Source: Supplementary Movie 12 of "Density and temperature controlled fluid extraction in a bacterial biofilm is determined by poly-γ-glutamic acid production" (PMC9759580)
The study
The authors put a 3 µl drop of B. subtilis cells on MSgg agar, a biofilm-promoting minimal medium, let it dry, and film the first hours of growth on a temperature-controlled microscope. They compare the wild-type isolate NCIB 3610 with strains lacking individual components of the extracellular matrix.

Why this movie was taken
It belongs to the matrix mutant series. From the file order and text, the strain should be the epsA-O deletion, which cannot make the matrix exopolysaccharide (EPS); no label in the frames confirms this. The temperature is probably 38 °C, as in the initial experiments. It is a single brightfield view, without fluorescent markers, taken from below through the agar, so the underside of the colony is seen. Part of the colony is in view, with bare agar outside it. Drying leaves a denser rim of cells at the edge of the drop (the 'coffee ring'). The printed clock runs from 0 to 500 min over 251 frames, about 2 min apart. Scale bar 500 µm.

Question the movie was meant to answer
How do the interior and the outer edge of a colony lacking EPS change during early growth, where and when?

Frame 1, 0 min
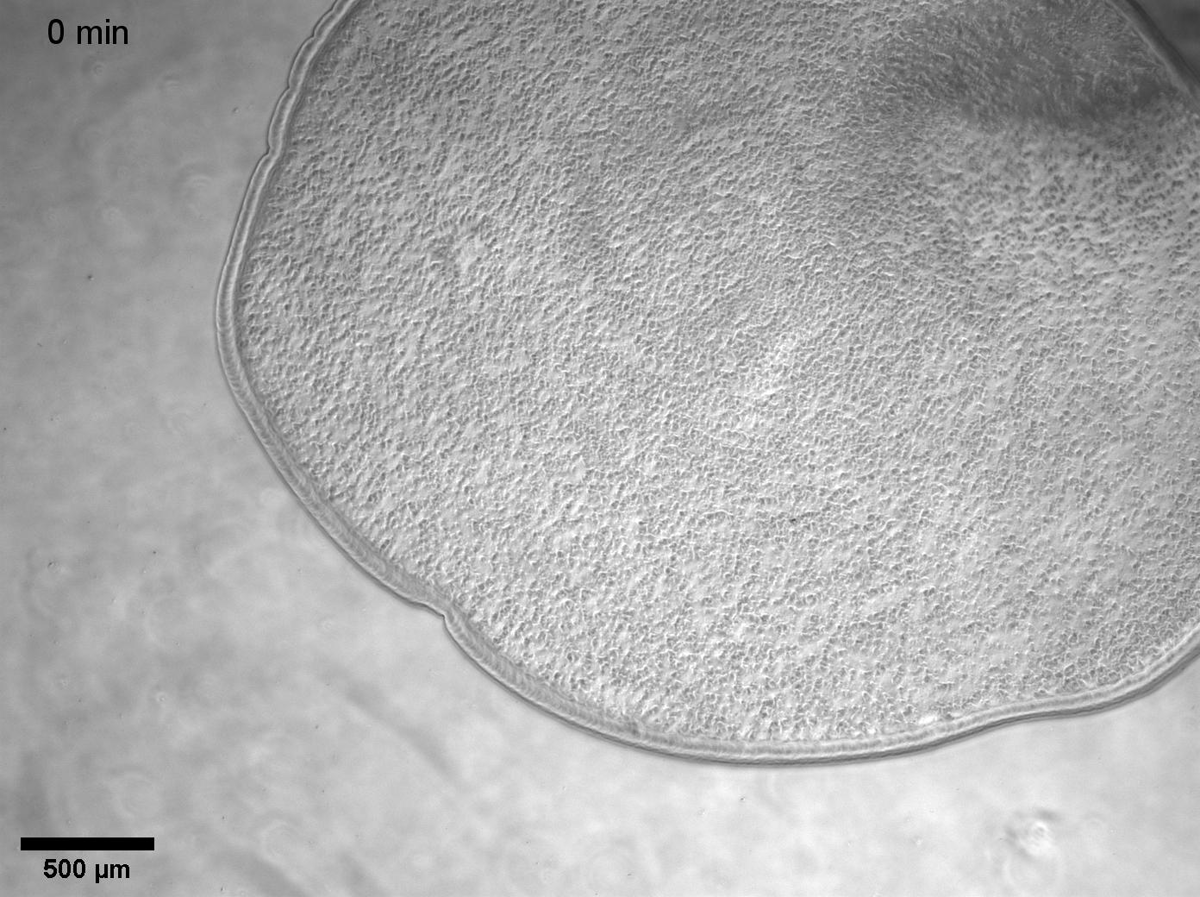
A drop of Bacillus subtilis cells has dried on MSgg agar and is starting life as a surface colony. On this medium, wild-type cells divide, and some switch from swimming to making matrix: EPS from the epsA-O operon, TasA fibres and a BslA surface coat. EPS helps hold cells together, and it has been proposed to draw water osmotically from the agar and so help colonies swell and spread, although imaging of spreading edges pointed to dividing chains rather than swelling (PMC9486643). This strain probably lacks epsA-O, so the experiment asks how interior and edge develop when cells can grow and may still make other matrix components, but have no EPS. The operon also encodes EpsE, a clutch that stops the flagella of matrix-making cells (PMC3000366), so such a mutant may stay motile too.

At 0 min the founders are still laid out largely as drying left them. A continuous rim, tens of micrometres wide, borders bare agar and fits a coffee ring, where evaporation carried cells to the pinned edge of the drop. Its shallow lobes and notch probably record uneven pinning rather than growth. Inside, cells form a fine, patchy mesh; single cells are too small to resolve here, so each grain is probably a cluster or a local difference in layer thickness. A darker patch with coarser speckling beside it, deeper in the colony, suggests uneven deposition, though residual liquid or agar relief could also contribute. One frame cannot show whether growth has begun.

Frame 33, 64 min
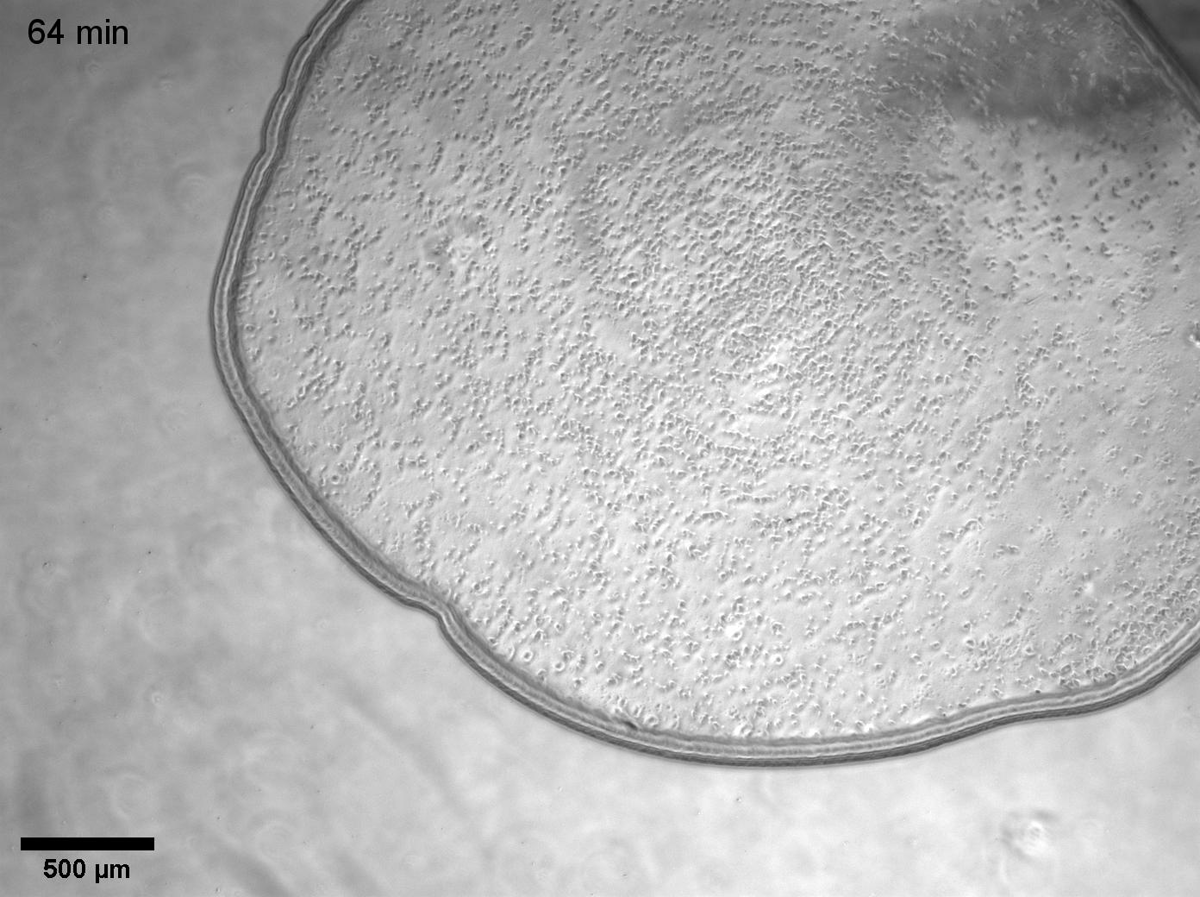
The interior founders are probably growing out of lag and filling the gaps between them, so a patchy deposit is turning into a nearly continuous layer. Up to about 22 min the mesh barely changes. It then opens gradually and smooths fastest after about 54 min, leaving scattered pits or clusters on an even background. This late acceleration fits exponential division, with the remaining spots probably unfilled gaps. Smoothing is most advanced in broad areas toward the rim, while the mesh stays densest around the middle, perhaps because cells were deposited unevenly. The pits and clusters keep their places from frame to frame while the relief fades, so cells loosening and swimming is an unlikely cause. A thin liquid film drawn from the agar could still level the relief; single cells are not resolved, so growth is not proven.

The coffee ring darkens from about 42 min, consistent with thickening as its crowded cells divide. Its lobes and notch persist and its outer boundary shifts by roughly 20 µm at most, so expansion onto bare agar has hardly begun. Early filling evidently does not need EPS, if this is the epsA-O mutant.

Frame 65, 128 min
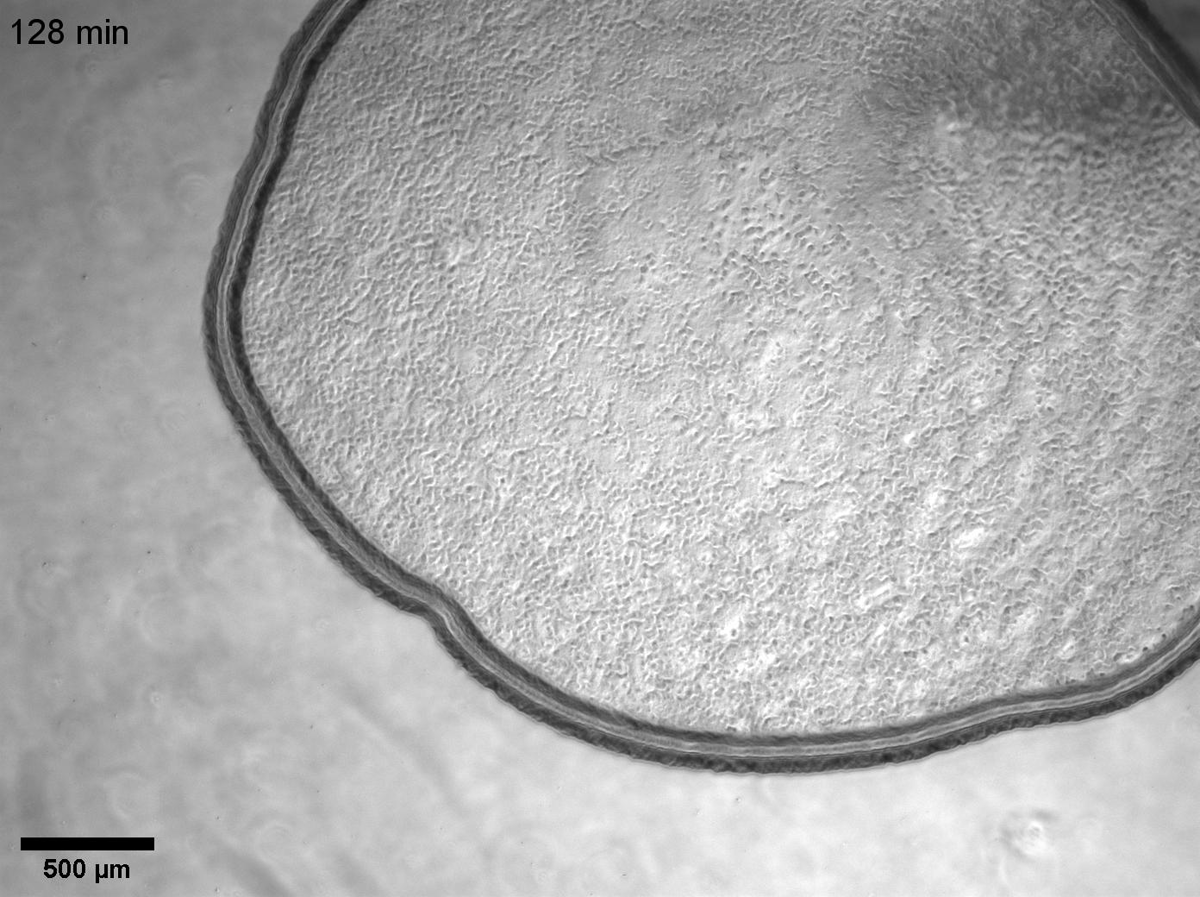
The interior now appears to be building upward in successive cell layers. It is nearly smooth by about 74 min, covered in fresh mesh at 86-106 min, mostly smooth again near 118 min and roughening at 128 min. Dividing cells probably fill one layer, then get pushed out of plane as islands that merge into the next. This repeat, roughly 45 min apart, favours growth over the one-off levelling by liquid suggested earlier, though optical interference or focus could exaggerate the texture. The middle lags: it is still smooth when the outer interior has roughened at 86-96 min, and still pitted when that zone smooths at 118 min, consistent with uneven founder density.

The coffee ring steadily darkens and widens on both sides, so its cells are probably piling up and spreading. Its outer boundary advances about 20-30 µm and becomes finely ragged by 128 min, while the notch rounds off. If EPS is absent, layering and this first slow advance do not require it.

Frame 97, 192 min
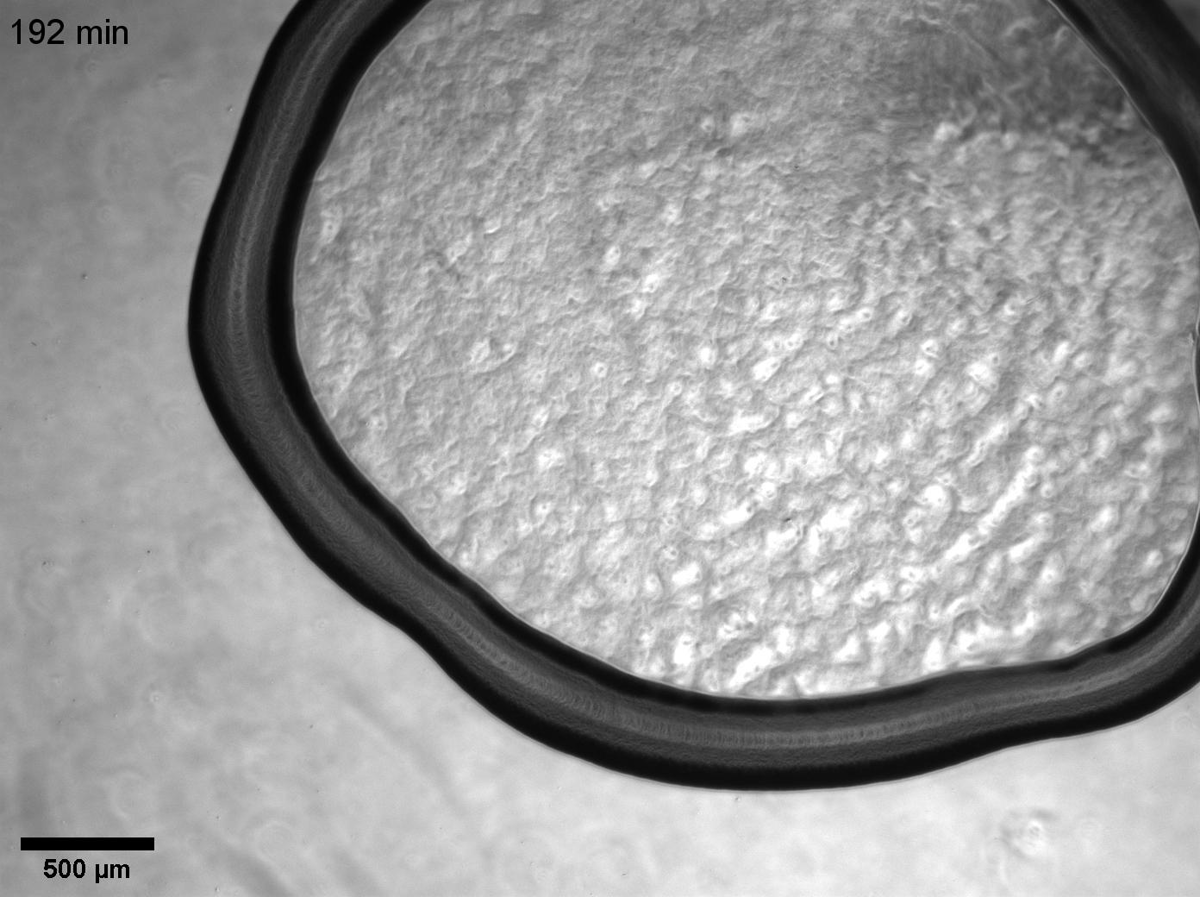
The coffee ring switches from slow thickening to rapid swelling. Until about 160 min its cells mainly make the outer margin more ragged. By 170 min both flanks are smooth and strongly dark, and the ring then widens by more than half, from about 200 µm to 330-420 µm at 192 min. Dark flanks beside a lighter crest fit a steep-sided ridge refracting light. Most spreading is inward, about 90-170 µm over the neighbouring lawn, against roughly 45-60 µm onto bare agar, and the notch fills out. Division feeds the ridge, but such sudden rounding and widening suggests that it has become a wet, fluid mass shaped by surface tension, probably with water drawn from the agar and surfactin aiding wetting. If EPS is absent, other solutes must supply the osmotic pull; swimming may contribute but is unresolved.

Interior cells coarsen their mesh into larger mounds and rounded, lens-like spots, strongest toward the lower interior. No further smooth phase appears, so the earlier synchronous layer cycle either drifts out of step or was partly optical.

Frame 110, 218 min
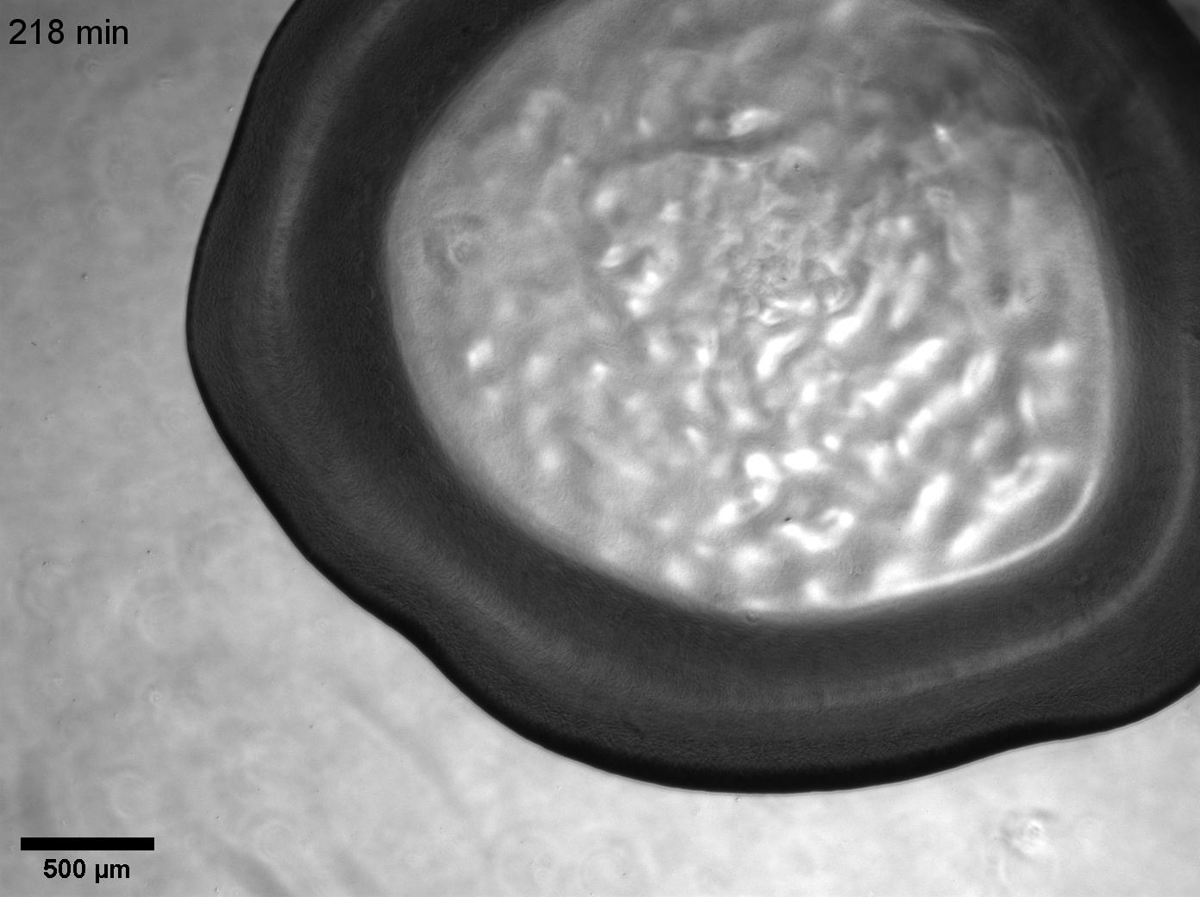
The coffee ring is now spreading almost entirely inward, as a wet cell mass draining onto the neighbouring lawn. Its inner front advances 290-410 µm in 26 min, about 11-16 µm/min, and the ring again nearly doubles in width to 630-840 µm. Its outer edge gains only about 10 µm, so it is probably held by the contact line on bare agar, whereas the lawn is already wet. Division could supply many of the cells, but this one-sided spread points to flow. The strongly dark inner flank fades by about 210 min and the crest blurs and shifts inward, suggesting that the inner slope is flattening.

Interior cells lose their fine mesh first beside the ring, from about 204 min, then progressively toward the middle, where a patch survives at 218 min. Broader, blurred lens-like mounds remain. Ahead of the ring the mounds hold their positions from frame to frame, so a thickening liquid film is probably covering and smoothing a lawn that stays put, and loosened, swimming cells are not needed to explain it. If EPS is absent, it is not needed for this inward advance.

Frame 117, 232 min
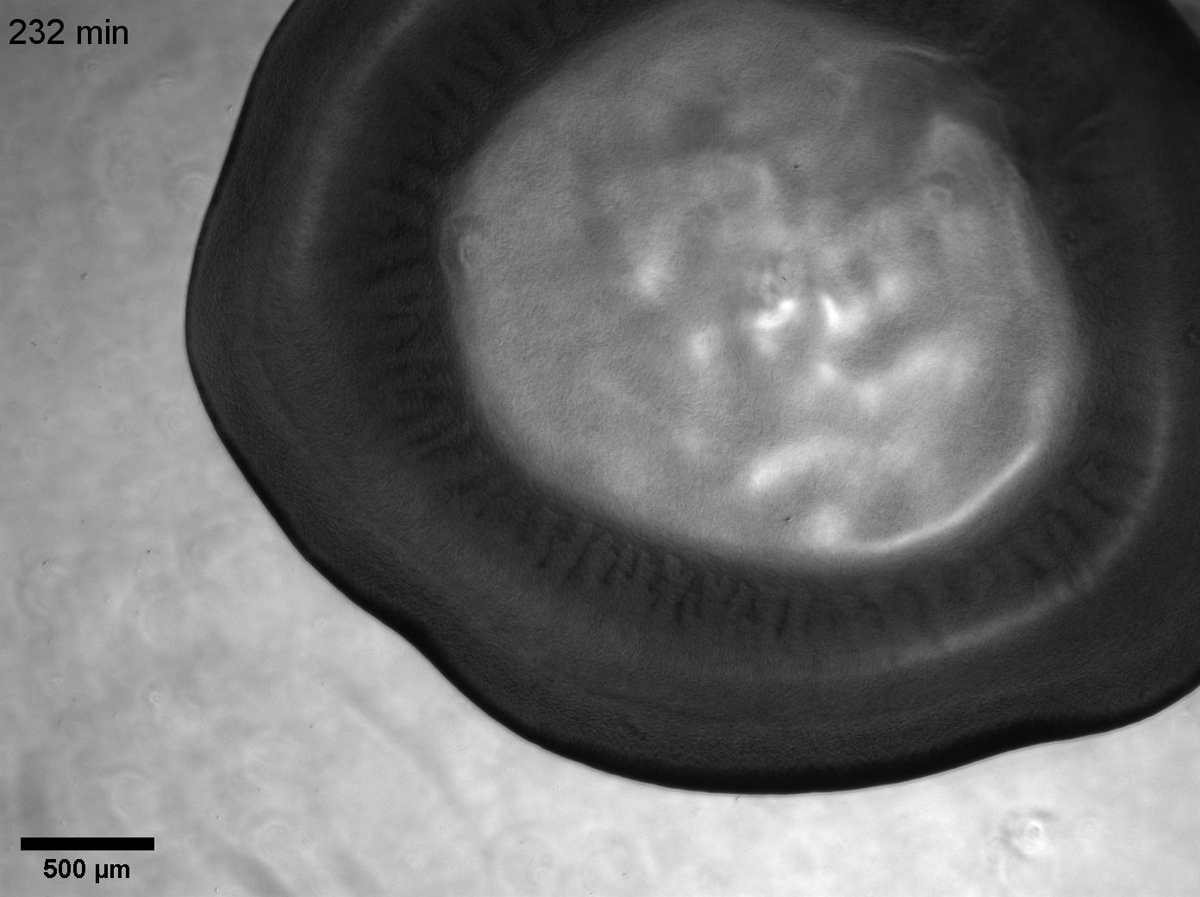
The coffee ring keeps draining inward as a wet cell mass. Its inner front gains another 190-240 µm at about 13-17 µm/min, while the outer edge stays put, so the ring reaches about 0.85-1.05 mm. Behind the front the fine texture is partly replaced between frames, whereas the lawn ahead still keeps its pattern, so the ring's cells are moving and the lawn's are not. New here are dark radial streaks behind the front. They emerge at about 220-224 min and by 232 min are a row of short stripes roughly 100 µm apart, over ground the front has just crossed. Cells there are probably being sorted into denser streams, through a surfactant-driven fingering instability or bioconvection of swimming, oxygen-seeking cells. Static wrinkling seems less likely in such a fluid mass, but motion within the streaks is unresolved.

Interior mounds fade from the ring inward, narrow ones first, while broader ridges merge and a small central patch persists. That order fits surface tension levelling a thickening liquid film, supporting the earlier wetting interpretation. The interior also darkens, consistent with accumulating cells.

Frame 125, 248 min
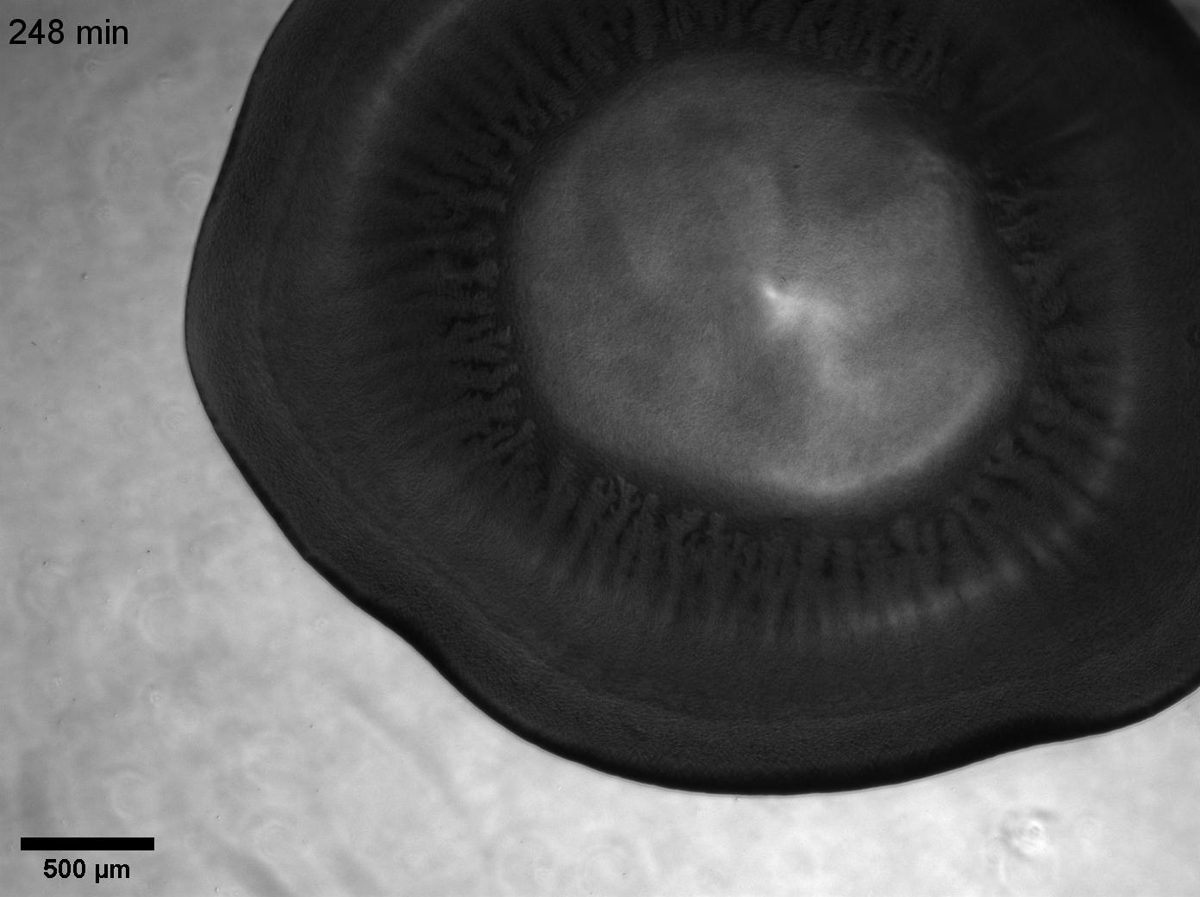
The wet cell mass keeps closing in on the middle, and cells behind its front gather into lengthening radial streaks. The inner front gains roughly 230-290 µm in 16 min, about 14-18 µm/min, while the outer edge stays pinned, so the ring reaches 1.1-1.3 mm. The streaks lengthen mainly at their inner ends, which follow just behind the front and become frayed and branched. Individual dark segments stay nearly in place or creep inward much more slowly than the front, and new segments form farther in, so the pattern is laid down behind the front rather than carried with it. Streaks now also break the ring's crest into beads on one side. Growth locked to the front fits flow-driven fingering, but bioconvection starting wherever the liquid has just deepened would trail the front too; depth and swimming remain unmeasured.

Interior cells lose their last fine mesh by about 238 min. Broad ridges then fade, and two central bright spots merge into one, probably the last lens-like relief as liquid levels the surface. The interior darkens while bare agar does not, consistent with cells accumulating through division and inflow.

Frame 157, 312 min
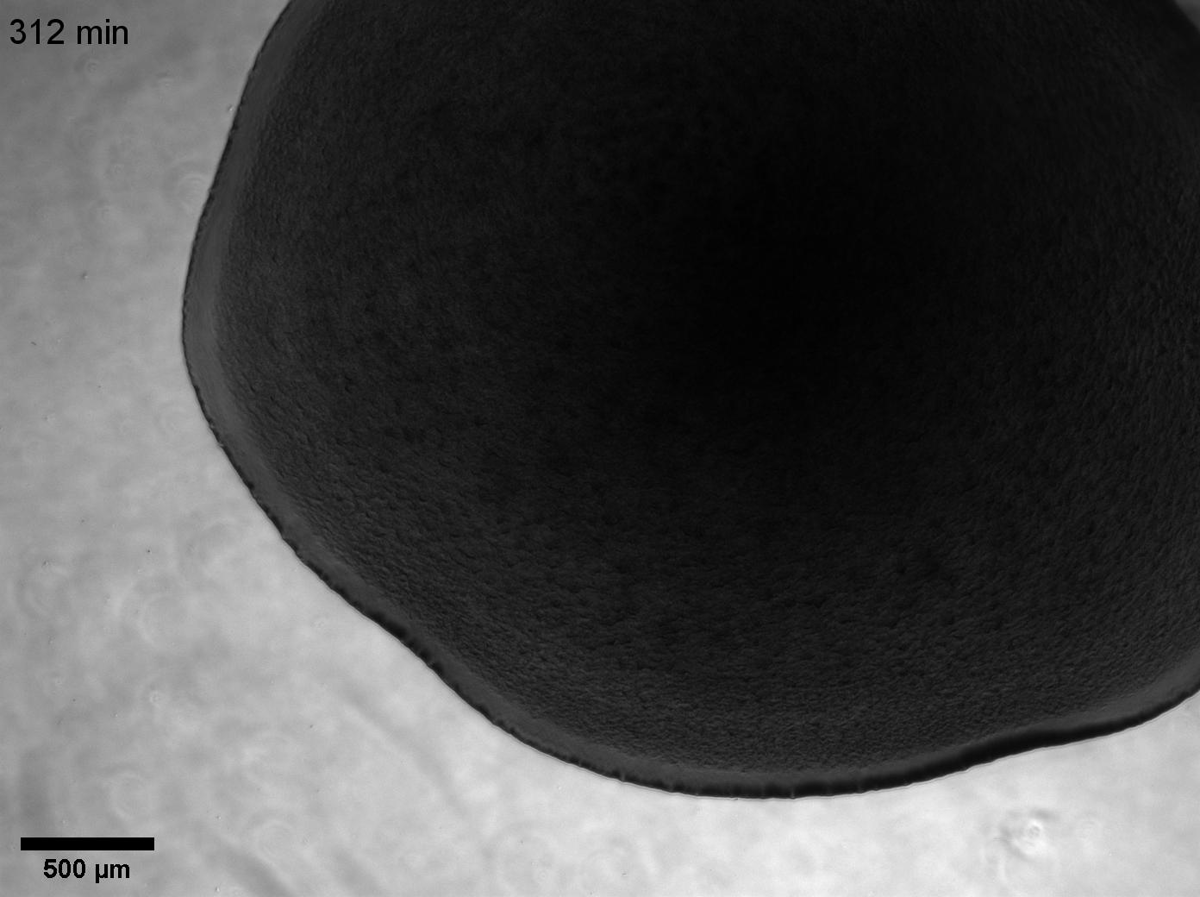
The wet cell mass closes over the middle, turning a thick-rimmed colony into one continuous, churning mound. The inner front speeds up from about 15 µm/min near 260 min to about 20 µm/min at 272-284 min, and covers the last 440 µm between 280 and about 291 min. That acceleration fits fluid converging on a shrinking hole and is hard to explain by division alone. The streaks follow the front, meet as a star at 290 min and are gone by about 302 min. The centre, formerly the most transparent part, is now the darkest, so cells and liquid have probably pooled there into a dome.

Behind the streaks, a fine grain spreads from the outer zone, erases their outer ends before closure, and covers most of the colony by 302-312 min. Its pattern is almost completely replaced every 2 min, while the rim and bare agar keep theirs, so the mass is being stirred. Collective swimming is the likely cause: a fast companion recording (strain unlabelled) shows cells swirling at about 10-20 µm/s. Stirring alone could also wipe out the streaks, so their loss does not identify their cause.

From about 290 min the rim gains a paler, smooth band about 100 µm wide, probably thinner or cell-poor. Its outer line becomes finely notched but advances by only 10-15 µm, so the edge remains pinned.

